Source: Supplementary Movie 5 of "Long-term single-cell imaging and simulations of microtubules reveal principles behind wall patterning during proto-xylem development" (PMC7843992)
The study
The authors make Arabidopsis hypocotyl epidermal cells, which normally do not become xylem, turn into proto-xylem by switching on the regulator VND7 with dexamethasone. They film the cortical microtubules of single living cells, measure their dynamics and compare them with computer simulations.

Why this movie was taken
It is the fourth of four high-temporal-resolution recordings of single induced cells, used to measure microtubule growth, shrinkage, catastrophe and rescue over time. One cell of a dark-grown seedling, in a single grey-scale panel; the bright signal is YFP-labelled tubulin (YFP-TUA5 in the text, YFP-TUB in the movie legend). Spinning disc microscopy, 5 s intervals in 5 min bursts every 30 min, so time jumps between bursts; the file's 183 frames suggest that not every image is included. The clock runs from 00:00:00 to 05:34:45 (hh:mm:ss) and appears to count from the start of recording; recordings typically began 6-11 h after induction, but this cell's exact time is not given. Scale bar 10 µm.

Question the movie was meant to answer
Does the arrangement of cortical microtubules change after VND7 induction, and if so how, where and when?

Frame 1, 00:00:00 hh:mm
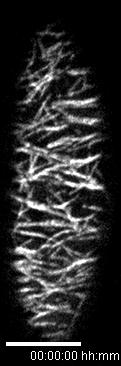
The cell is a dark-grown hypocotyl epidermal cell being pushed by VND7 into a xylem fate it would not normally adopt. YFP-tubulin marks its cortical microtubules, polymers lying just under the plasma membrane. In plant cells generally, new microtubules start mostly from γ-tubulin complexes on existing ones, grow and shrink at their ends, bundle at shallow encounters, and are cut by katanin at crossovers. They also guide cellulose synthase, so in proto-xylem, microtubule bands foreshadow the ring or spiral wall thickenings that let a water-conducting cell resist collapse yet still stretch. The recording asks how a dispersed array becomes banded: whether microtubules move, or are lost in gaps while being sustained in bands.

At this moment the array is biased across the cell's long axis but not yet cleanly banded. Thick transverse strands, probably bundles, are irregularly spaced, while oblique microtubules cross between them, forking and joining mid-cell. Toward the upper tip the polymers are finer and more oblique; toward the lower end they are closely packed and mostly transverse. Dark patches mid-cell still hold faint microtubules. Because recordings usually began hours after induction, some of this unevenness may already be early patterning, but one frame cannot separate that from ordinary array variation.

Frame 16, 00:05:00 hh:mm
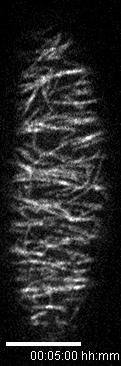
The cortical array is turning over within minutes, through exchange of its polymers rather than a wholesale shift, while its overall transverse bias hardly changes. Order rises toward the upper tip and slightly at the lower end, but not in mid-cell. There, the thick oblique strands that crossed and forked give way to a dense zone of finer, near-parallel microtubules, established within about three minutes. Near the upper tip, an oblique strand and a transverse one become a continuous arc within the first 40 seconds, and it then persists, as expected if growing ends joined or extended a bundle. Arabidopsis microtubules typically grow several micrometres per minute, fast enough for this. Probably, discordant microtubules shrink or are severed while those meeting at shallow angles bundle and survive.

A sparse region just above the dense zone persists, yet thin microtubules still cross it at the end, so it is not a cleared gap and regular bands are not established. The cell-wide dimming probably reflects YFP bleaching, so it is not evidence of net depolymerization.

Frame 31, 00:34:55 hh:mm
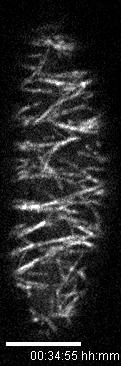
The cortical array has coarsened: the fine, closely spaced microtubules seen half an hour ago have given way to fewer, thicker strands, probably bundles, separated by wider sparse regions. This is what early band-and-gap sorting could look like, but the strands are tilted, branched and unevenly spaced. The lower end has lost its transverse order and is now a loose mesh with steep strands.

Most of the coarsening happened in the unrecorded gap, so its route is unknown. Within the four minutes filmed, individual strands remain labile. In the upper mid-cell, a thick transverse bundle thins on one side while a side branch strengthens into an arc reaching the next strand, consistent with growth along a new path plus shrinkage of the old one. A sparse region below mid-cell stays open; its lower bordering bundle lasts, while its upper one weakens.

Brightness was higher when filming resumed and then fell again, supporting bleaching over steady polymer loss.

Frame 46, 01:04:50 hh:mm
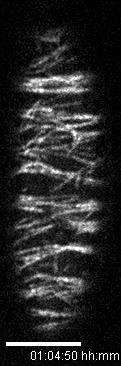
The cortical array is now sorting into transverse bands separated by sparse gaps, the clearest proto-xylem-like order so far. The loose mesh at the lower end has been replaced by stacked transverse bundles, and a pair of parallel bundles below the upper tip is flanked by sparse cortex. Most of this arose in the unfilmed gap, so the movie cannot show whether microtubules moved or were replaced.

Within the burst, bands and gaps behave differently. The paired bundles and most lower bands hold position for over four minutes, probably while their individual microtubules turn over. A steep microtubule or thin bundle bridging a lower gap lasts for minutes but fades, so gaps are still entered and not yet fully cleared.

The upper mid-cell lags: its tangled polymers keep rearranging. A bundle loop around a sparse opening loses its continuous outline, while a short hooked strand appears nearby, consistent with local shrinkage and regrowth. Overall dimming is again probably bleaching, so it cannot measure polymer loss.

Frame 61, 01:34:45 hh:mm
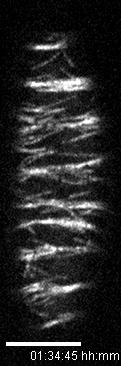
The cell is now holding its bands while microtubules in the gaps come and go, the clearest sign yet that the two zones behave differently. During the unfilmed gap, the paired bundles below the upper tip became one thick band, by merging or by loss and replacement, and the lagging upper mid-cell tangle became mostly transverse.

Over the four filmed minutes, the main bands stay put. In the gap below the upper mid-cell bundles, a steep microtubule first grows about 1.7 µm in 40 seconds, almost reaching the next band, then loses that length within 20 seconds at about 01:31:25. It re-extends by 01:32:25, breaks down to a fragment and is gone by 01:33:45. Slow growth followed by fast shortening fits catastrophe, with rescue or a new microtubule on the same path. Most oblique strands crossing the lowest gaps also fade, by shrinkage or severing, and the movie cannot tell which dominates.

Gaps still admit polymers: a thin, near-transverse microtubule spreads from one flank across that same upper gap, and a new oblique strand links the tip bundle to the thick band. Clearing is therefore a balance of entry and loss.

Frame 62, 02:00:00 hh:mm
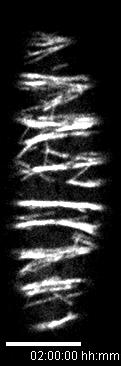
The cell is consolidating its bands along much of its length, but not irreversibly. Over 25 unfilmed minutes, the two bands just below mid-cell kept their places and became smoother and more continuous, with mostly empty cortex around them. The fine, tangled strands of the upper mid-cell have condensed into two thick, near-transverse bundles. Bands that keep their position while their surroundings thin out fit local maintenance plus loss between them better than wholesale movement, though the route was not filmed.

Toward the upper tip, order has loosened. The single thick band has split into several strands, and a substantial oblique bundle now bridges the gap beneath it, so the earlier apparent merger was not stable. The tip bundle has become an oblique fan. Steep, branched microtubules also enter the gap below the condensed pair, probably by branching nucleation or growth out of bands.

The signal is brighter again, probably fluorescence recovery through fresh or exchanged YFP-tubulin, so brightness alone does not show that bands gained polymer.

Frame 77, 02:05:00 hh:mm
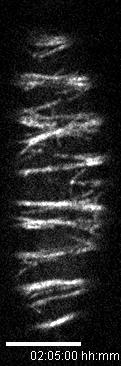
The cell keeps its band positions over these five minutes while rewiring microtubules inside and between bands. In the upper mid-cell, the condensed pair does not stay two parallel bundles. By about 02:02:20 the left arm of the lower bundle runs continuously into the right arm of the upper one. It then straightens into an oblique strand, while the upper bundle's left arm weakens. Growth across the narrow space and shallow-angle bundling, with shrinkage of the old path, probably explain this better than sideways movement of whole bundles.

Clearing continues in nearby gaps. The steep, branched microtubules below the pair dwindle to a short stub, and the broad oblique bridge below the upper-tip band thins to a narrow strand. These losses stand out against general dimming, which is again probably bleaching.

The two bands just below mid-cell hold position, but the lower one frays at one flank into fine strands spreading into adjacent gaps. Stable position therefore still does not mean stable polymer.

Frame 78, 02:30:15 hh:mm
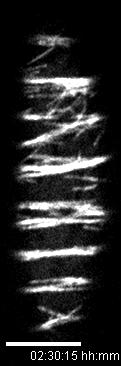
The cell has sharpened its band-and-gap pattern in the lower half, and it has done so without relocating most bands. Over 25 unfilmed minutes, the bands from mid-cell downward stayed within about a micrometre of their earlier places. The one below the mid-cell pair, previously frayed at a flank, is now a single continuous band, and the gaps on either side have lost their oblique strands. Shrinkage or severing of gap microtubules, with growth and bundling sustained in bands, probably explains this best. Recovered YFP signal makes every band look thicker, but the contrast still counts because the gaps remain dark in the same frame.

The upper half still lags. A thick transverse band now lies below the tip, but a fine branched mesh links it to the persistent oblique bundle. In the large mid-cell gap, the branched cluster has given way to two short, near-transverse strands at one flank. At the lower end, a single oblique bundle has become a crossover, so order there remains unsettled.

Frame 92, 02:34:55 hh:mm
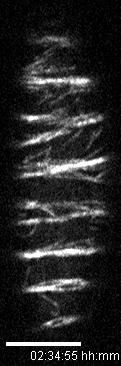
The cell keeps its bands in place while actively clearing the gaps between them. In the large mid-cell gap, the lower of the two short strands first dims, then extends inward by about 02:31:55, and is gone by about 02:33:15; the middle of that gap is now empty, with a strand remaining close beneath its upper band. An oblique microtubule or thin bundle leaves a lower band at about 02:32:15 and lengthens by roughly 2.7 µm over 80 seconds, about 2 µm per minute. It pauses for 20 seconds, then loses most of its free length within the next 40, leaving only fine strands close to the band. Slow growth followed by faster shortening fits catastrophe, while the parent band persists.

Bands also rewire internally. In the pair below mid-cell, the lower bundle's left arm becomes continuous with an oblique branch while its own right arm fades, resembling the earlier exchange higher up; growth, bundling and selective loss probably explain both.

Clearing remains incomplete: the mesh below the upper-tip band thins, but oblique strands multiply above it, and a new one enters the lowest gap. Overall dimming is again probably bleaching.

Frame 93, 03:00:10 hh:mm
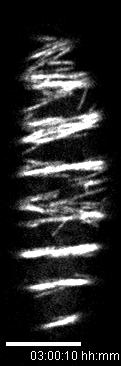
The cell has consolidated its bands at the lower end while patterning slips back in mid-cell, so ordering is uneven along one cell. Over 25 unfilmed minutes, the lowest two bands went from split, loop-like bundles to mainly single ones in the same places, with a faint side strand left on the upper one. The oblique strand between them is gone. Probably bundling within bands and selective loss outside them did this, without band movement.

The large mid-cell gap, whose centre had been cleared, has been re-entered by several strands from one flank. The pair beneath it has become a branched mesh, with a steep strand entering the next gap. New microtubules probably branched or grew out of the bands faster than they were lost, though severing could also release fragments.

Higher up, the upper mid-cell pair has closed into one broad oblique zone, whereas the band below the tip now shows two parallel bundles. YFP signal has recovered, so apparent thickening is not proof of added polymer.

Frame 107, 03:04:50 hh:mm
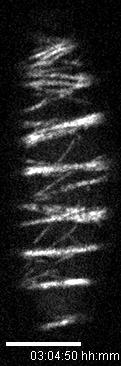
The cell keeps its main band positions, but long microtubules now re-enter several gaps, and bands do not act as barriers to them. A thin oblique microtubule grows from one flank across the large mid-cell gap between about 03:01:50 and 03:02:30. An apparently aligned segment emerges beyond the band above at 03:03:50 and, after a pause, lengthens about 2 µm in 40 seconds, a typical plus-end growth rate, to about 3 µm. Another microtubule leaves the third-lowest band, bends as it grows up to the band above by 03:02:30, and persists; later strands enter that gap and the next one down from the other sides. Whether aligned paths are one polymer or several is unresolved.

Loss continues beside this entry. The steep strands below the upper-tip band and mid-cell pair vanish within 40 seconds, probably by catastrophe and shrinkage. The oblique bridge below the tip breaks, rejoins, breaks again to leave a short stub for over a minute, then thinly reconnects, probably by regrowth.

The broad upper mid-cell zone loses most parallel strands and concentrates into one oblique bundle, consistent with selective retention. Since these faint entrants appear despite probable bleaching, the re-entry is real, and gaps remain accessible.

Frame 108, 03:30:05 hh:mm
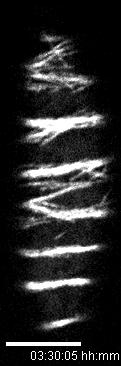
The cell has cleared most of its gaps while keeping its bands, so the long microtubules that re-entered half an hour ago were mostly transient. The three lowest bands hold their places as single bundles, and the oblique strands between them are gone. The gaps above and below the upper mid-cell band are now empty too, including the former bridge below the tip. Recovered YFP signal exaggerates band thickness, but it should also have revealed surviving gap polymers, so this loss is real. Catastrophe and shrinkage, perhaps with severing, probably outpaced entry, though the route was unfilmed.

The large mid-cell gap is the exception. A bundle now runs obliquely across it and meets the band below in a V at one flank, with another strand above. Early entrants there were probably reinforced by bundling before they could be lost. A similar V joins the tip fan to its neighbouring band, and the upper mid-cell band is forked, so the upper half still lags.

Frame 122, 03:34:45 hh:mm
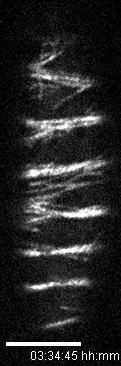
The cell is loosening the oblique bundle that had invaded its large mid-cell gap, while neighbouring bands keep their places. Over these minutes the bundle dims and frays into finer strands lying closer to parallel with the band above, and the V's lower arm breaks into a loose fan. The rest of that lower band stays bright, so bleaching alone cannot explain the difference. Shrinkage or severing within the bundle, with regrowth along nearby paths, probably does. Any reinforcement by bundling inferred earlier was therefore not lasting.

Open cortex is still being tested: a strand rises from the lower band into the gap by about 03:32:25, lengthens until 03:33:05 to 03:33:25 and is gone by 03:33:45, as expected of growth followed by catastrophe. A short strand above the lowest band appears within 40 seconds, is strongest at about 03:31:45, nearly vanishes a minute later and then flickers faintly to the end, so it is mostly lost rather than established. A new oblique strand extends from the upper-tip band into the gap below it. Clearing thus remains dynamic.

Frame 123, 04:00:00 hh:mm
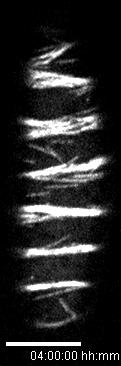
The cell has cleared most of its large mid-cell gap and rebuilt the band below it, turning its stubborn exception into a more ordinary band-and-gap unit. Over 25 unfilmed minutes, the invading oblique bundle and the V it formed have gone. The lower band's frayed arm is again thick and continuous across the cell, with only a small fork at that flank. That arm gained relative to the rest of its own band, so recovered YFP signal alone cannot explain it. Probably growth and bundling restored the band while gap polymers shrank or were severed. The surviving strands lie mostly near-parallel, close beneath the upper band.

Higher up, the upper mid-cell band's fork has become two closely spaced, partly joined bundles, and the long oblique strand below the upper-tip band is gone. But new oblique strands now enter the gap just beneath that paired band. The lowest band has become a thin, hooked strand meeting a steep one, so its earlier consolidation was not permanent.

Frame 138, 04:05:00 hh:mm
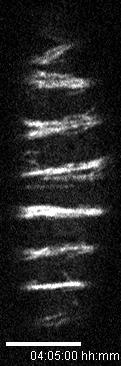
The cell clears the gap beneath its paired upper mid-cell band almost completely, and here the sequence is visible. A microtubule leaves the lower bordering band and lengthens by about 2 µm in the first 40 seconds, a typical plus-end growth rate, holds briefly, and is gone by 04:01:20, probably through catastrophe and rapid shrinkage. The older oblique strand opposite loses contact with the band, breaks into separate segments and fades. That pattern suggests severing, although shrinkage of overlapping polymers could look similar.

The bordering band behaves differently: part of its middle thins from around 04:02:40 and most at 04:04:20, yet a narrow continuous bundle spans it by the end, consistent with local regrowth or rebundling. The fork on the band below it closes into a single bundle.

Further down, a steep microtubule grows from the upper of the two lowest robust bands, spans the gap between them by about 04:03:00, and has gone by 04:04:20. The hooked lowest strand weakens to roughly half its contrast by 04:02:40, then persists as faint short strands that strengthen slightly at the end, so that end remains unstable. General dimming is again probably bleaching.

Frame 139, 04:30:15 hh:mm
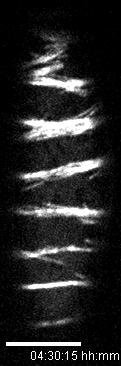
The cell now holds seven transverse bands about 4-5 µm apart. The lowest is a single continuous strand where two short ones lay before, but it remains as faint as at the end of the last burst. Its persistence in nearly the same place could reflect positional information outlasting individual polymers, perhaps a membrane pattern such as ROP domains, which promote gap depolymerization in metaxylem and are suspected in protoxylem too (PMC11811878). Since faint strands never quite disappeared there, surviving polymers could equally have kept the site.

Over 25 unfilmed minutes, the large mid-cell gap lost most strands lying beneath its upper band, leaving short ones at the flanks, while that band became a thick, compact bundle. The gap above it lost its last fragments. Bundling in bands and selective loss outside them probably explain both; recovered YFP signal exaggerates thickness but cannot empty gaps.

Sorting remains reversible. The upper-tip band's upper bundle has given way to an oblique strand joining the tip fan in a zigzag. Fine strands leave the paired upper mid-cell band at one flank, and the third band from the bottom sends a branch into the gap beneath, probably by branching nucleation or outgrowth.

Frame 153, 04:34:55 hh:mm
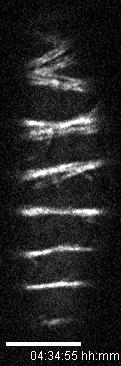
The cell clears its gaps within minutes of microtubules entering them, while all seven bands keep their places. In the gap below the upper-tip band, a steep microtubule or thin bundle grows out from that band and lengthens from about 2 to just over 3 µm between 04:31:55 and 04:32:35, almost reaching the next band. It stays at about that length for some 80 seconds, then within 20 seconds its far part is lost, leaving stubs near the parent band by 04:34:15 and nothing by the end. Loss that leaves the base fits catastrophe and shrinkage after a long pause, though severing near the base is not excluded. A shorter entrant opposite extends and is lost twice, each time within about a minute, and strands below the paired band and the branch from the third-lowest band also disappear.

The bands are not static. The upper-tip band loosens into finer strands and the mid-cell band frays along its lower side. The band beneath thins in the middle while its flanks stay bright, and the lowest shortens. The second-lowest remains compact, so uniform bleaching alone cannot explain these differences; local loss and unbundling probably contribute.

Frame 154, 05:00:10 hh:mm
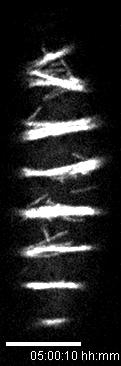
The cell has kept all seven bands in place and repaired most of the loosening seen in the last burst, while microtubules again enter several gaps. The band beneath mid-cell, whose middle had thinned, is now continuously thick, and the mid-cell band has largely reabsorbed its frayed lower edge. The middle gained relative to its own flanks, so recovered YFP signal alone is unlikely to explain it; growth and rebundling along the remaining track probably do. The lowest band has also gained contrast against its neighbour.

Below the mid-cell pair of bands, a long oblique microtubule or thin bundle diverges from the third-lowest band at a shallow angle, and a steep strand about 2 µm long meets it nearly at right angles. That angle is wider than the roughly 40° average of branching nucleation (PMC4203123). However, in another induced cell of this study new microtubules emerge from bands at highly variable angles and swivel, so nucleation cannot be excluded; a stalled or crossing microtubule is the alternative. Beneath the mid-cell band, a short, detached strand could be a severed fragment or an independently nucleated polymer.

The two lowest gaps stay nearly empty, whereas fine strands still cross the tip zigzag. Brighter signal makes faint entrants easier to see, so their apparent increase is uncertain.

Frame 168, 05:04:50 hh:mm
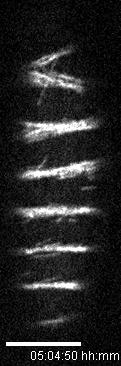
The cell holds all seven bands while testing and clearing the gaps between them. In the gap beneath the mid-cell band, the strand at one flank disappears within about 40 seconds. A second one enters from the same flank, reaches about 2 µm by 05:03:10 and just over 4 µm by 05:03:50, holds for 20 seconds, then loses more than half its length in the next 40. Growth at roughly 3 µm per minute followed by faster shortening fits catastrophe. Re-entry from that flank makes the earlier "severed fragment" less likely; these are probably microtubules arriving from the cell's out-of-view side.

Above the third-lowest band, the right-angled strand vanishes, while an oblique one lengthens to 05:02:30 and then loses about 1.5 µm in 20 seconds. Another microtubule enters the same gap from the opposite flank at about 05:02:10, grows about 2 µm inward by 05:03:10, and is gone by 05:03:50. The two approach but never join, so this too looks like independent growth and catastrophe rather than a cut piece of the oblique strand.

The bands also loosen: the paired band opens at one flank and the upper-tip band separates into finer strands. Bleaching may exaggerate this by revealing separations that were saturated before. New steep entrants appear by the end, so clearing is still balanced against entry.

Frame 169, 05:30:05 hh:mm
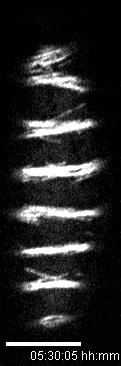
The cell keeps all seven bands within about a micrometre of their earlier places while replacing nearly all the polymers that were testing the gaps. Over 25 unfilmed minutes, the detached strand beneath the mid-cell band, the fragments under the next band and the steep entrants higher up have gone. Recovered YFP signal would have made survivors easier to see, so these losses are real. The third-lowest band has lost the thin parallel strand below it and is now one compact bundle, through bundling or loss of that strand.

Entry continues elsewhere. An oblique bundle now meets the second-lowest band in a shallow V, in a gap that was nearly empty, and another strand rises from the paired band. Branching nucleation or outgrowth could explain both. The lowest band is rebuilding as a small lens of two strands, and the tip fan has become a finer, multistranded mesh, so the two ends remain less settled than mid-cell. Saturation exaggerates band thickness and may hide splits.

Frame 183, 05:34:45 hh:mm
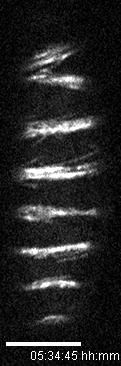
The cell ends the recording with seven transverse bands, still clearing gaps within minutes while new microtubules enter. Beneath the mid-cell band, a microtubule or thin bundle extends obliquely from one flank, from about 2.5 to 5 µm between 05:32:25 and 05:33:05, then shortens step by step toward that flank and is gone a minute later, fitting growth followed by catastrophe. The V-forming strand above the second-lowest band instead shrinks to an isolated segment before vanishing; loss at both ends, perhaps with severing, probably explains this.

Near-parallel entrants are lost too. A thin strand about 1 µm below the band beneath mid-cell lengthens along it until it runs most of the way across at about 05:32:45, yet the newly extended half is gone by 05:34:05, so alignment alone does not protect it. That band thins at one flank and loosens at the other, beyond any uniform bleaching. Late strands appear above the mid-cell band and below the third-lowest.

Across the movie, bands mostly formed without visible wholesale migration, and persisted despite continuing turnover. This supports local maintenance plus gap loss, though unfilmed intervals leave the route partly inferred.

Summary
Cortical microtubules, which guide cellulose synthase, foreshadow the wall bands of proto-xylem. Over 5.5 hours this VND7-induced cell turned a crowded array, transverse-biased but crossed by oblique strands (00:00:00), into seven transverse bands about 4-5 µm apart. The array coarsened by 00:34:55, and bands and gaps were recognisable by 01:04:50. By 02:00:00 thick bands bordered sparse cortex, but the upper half remained tangled. Long microtubules re-entered gaps around 03:02-03:05; most were gone by 03:30:05, and the large mid-cell gap was mostly clear by 04:00:00. Seven bands, the lowest still faint, stood at 04:30:15 and persisted to 05:34:45.

Order came through continuing turnover. Microtubules grew into gaps at roughly 2-4 µm per minute, often for a few micrometres, and many vanished within one or two minutes, usually shortening faster than they grew. Catastrophe and shrinkage, sometimes severing, probably explain this. Bands also frayed and thinned, but were rebuilt, probably by growth and bundling. YFP dims in each burst and recovers between them, and rising background noise suggests the display was rescaled, so brightness cannot measure total polymer.

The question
Yes, the arrangement changes, but the movie answers the question only partly. Comparing 00:00:00 with 04:30:15 shows clearly that a crowded array became separated bands. Most sorting occurred between about 00:35 and 04:00. The lower half led the upper by up to about an hour, while both ends stayed less settled, although a review describes banding as simultaneous across each cell (PMC9065968). Filmed bursts, such as 04:31:55-04:34:55 and 05:32:25-05:34:05, support selective loss in gaps beside persistent bands. However, most large reorganisations fell in unfilmed intervals, and measured dynamics are needed to show that catastrophe or rescue differs between zones. With one cell, no uninduced control and unknown time since induction, VND7's role and absolute timing cannot be established here.

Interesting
1. Neighbouring bands seem to combine. The pair below mid-cell at 02:00:00 is replaced by a mesh between their positions at 03:04:50, then one band by 04:00:00. This could adjust spacing by local merging or by replacement. The change is clear, its route uncertain. Continuous imaging with photobleached or photoconverted marks on each band would distinguish them.

2. The lowest band fades from about the contrast of its neighbour at 03:00:10 to roughly a fifth of it at 04:02:40, stays faint at 04:30:15, and partly recovers in the same place by 05:00:10. Faint strands never fully disappear, so surviving polymers could hold the site as well as positional memory such as ROP domains; focus at the cell's tapering end may also contribute. Confidence is moderate for the weakening and low for the cause. Brief oryzalin depolymerization and washout, with ROP and tubulin markers, would test whether the position survives without polymer.

3. A strand nearly parallel to the band beneath mid-cell, about 1 µm away, extends across most of the cell by 05:32:45 and loses half by 05:34:05. Transverse alignment alone may therefore not protect polymers outside bands. One event gives low confidence; survival should be compared by angle and distance from bands across many cells.

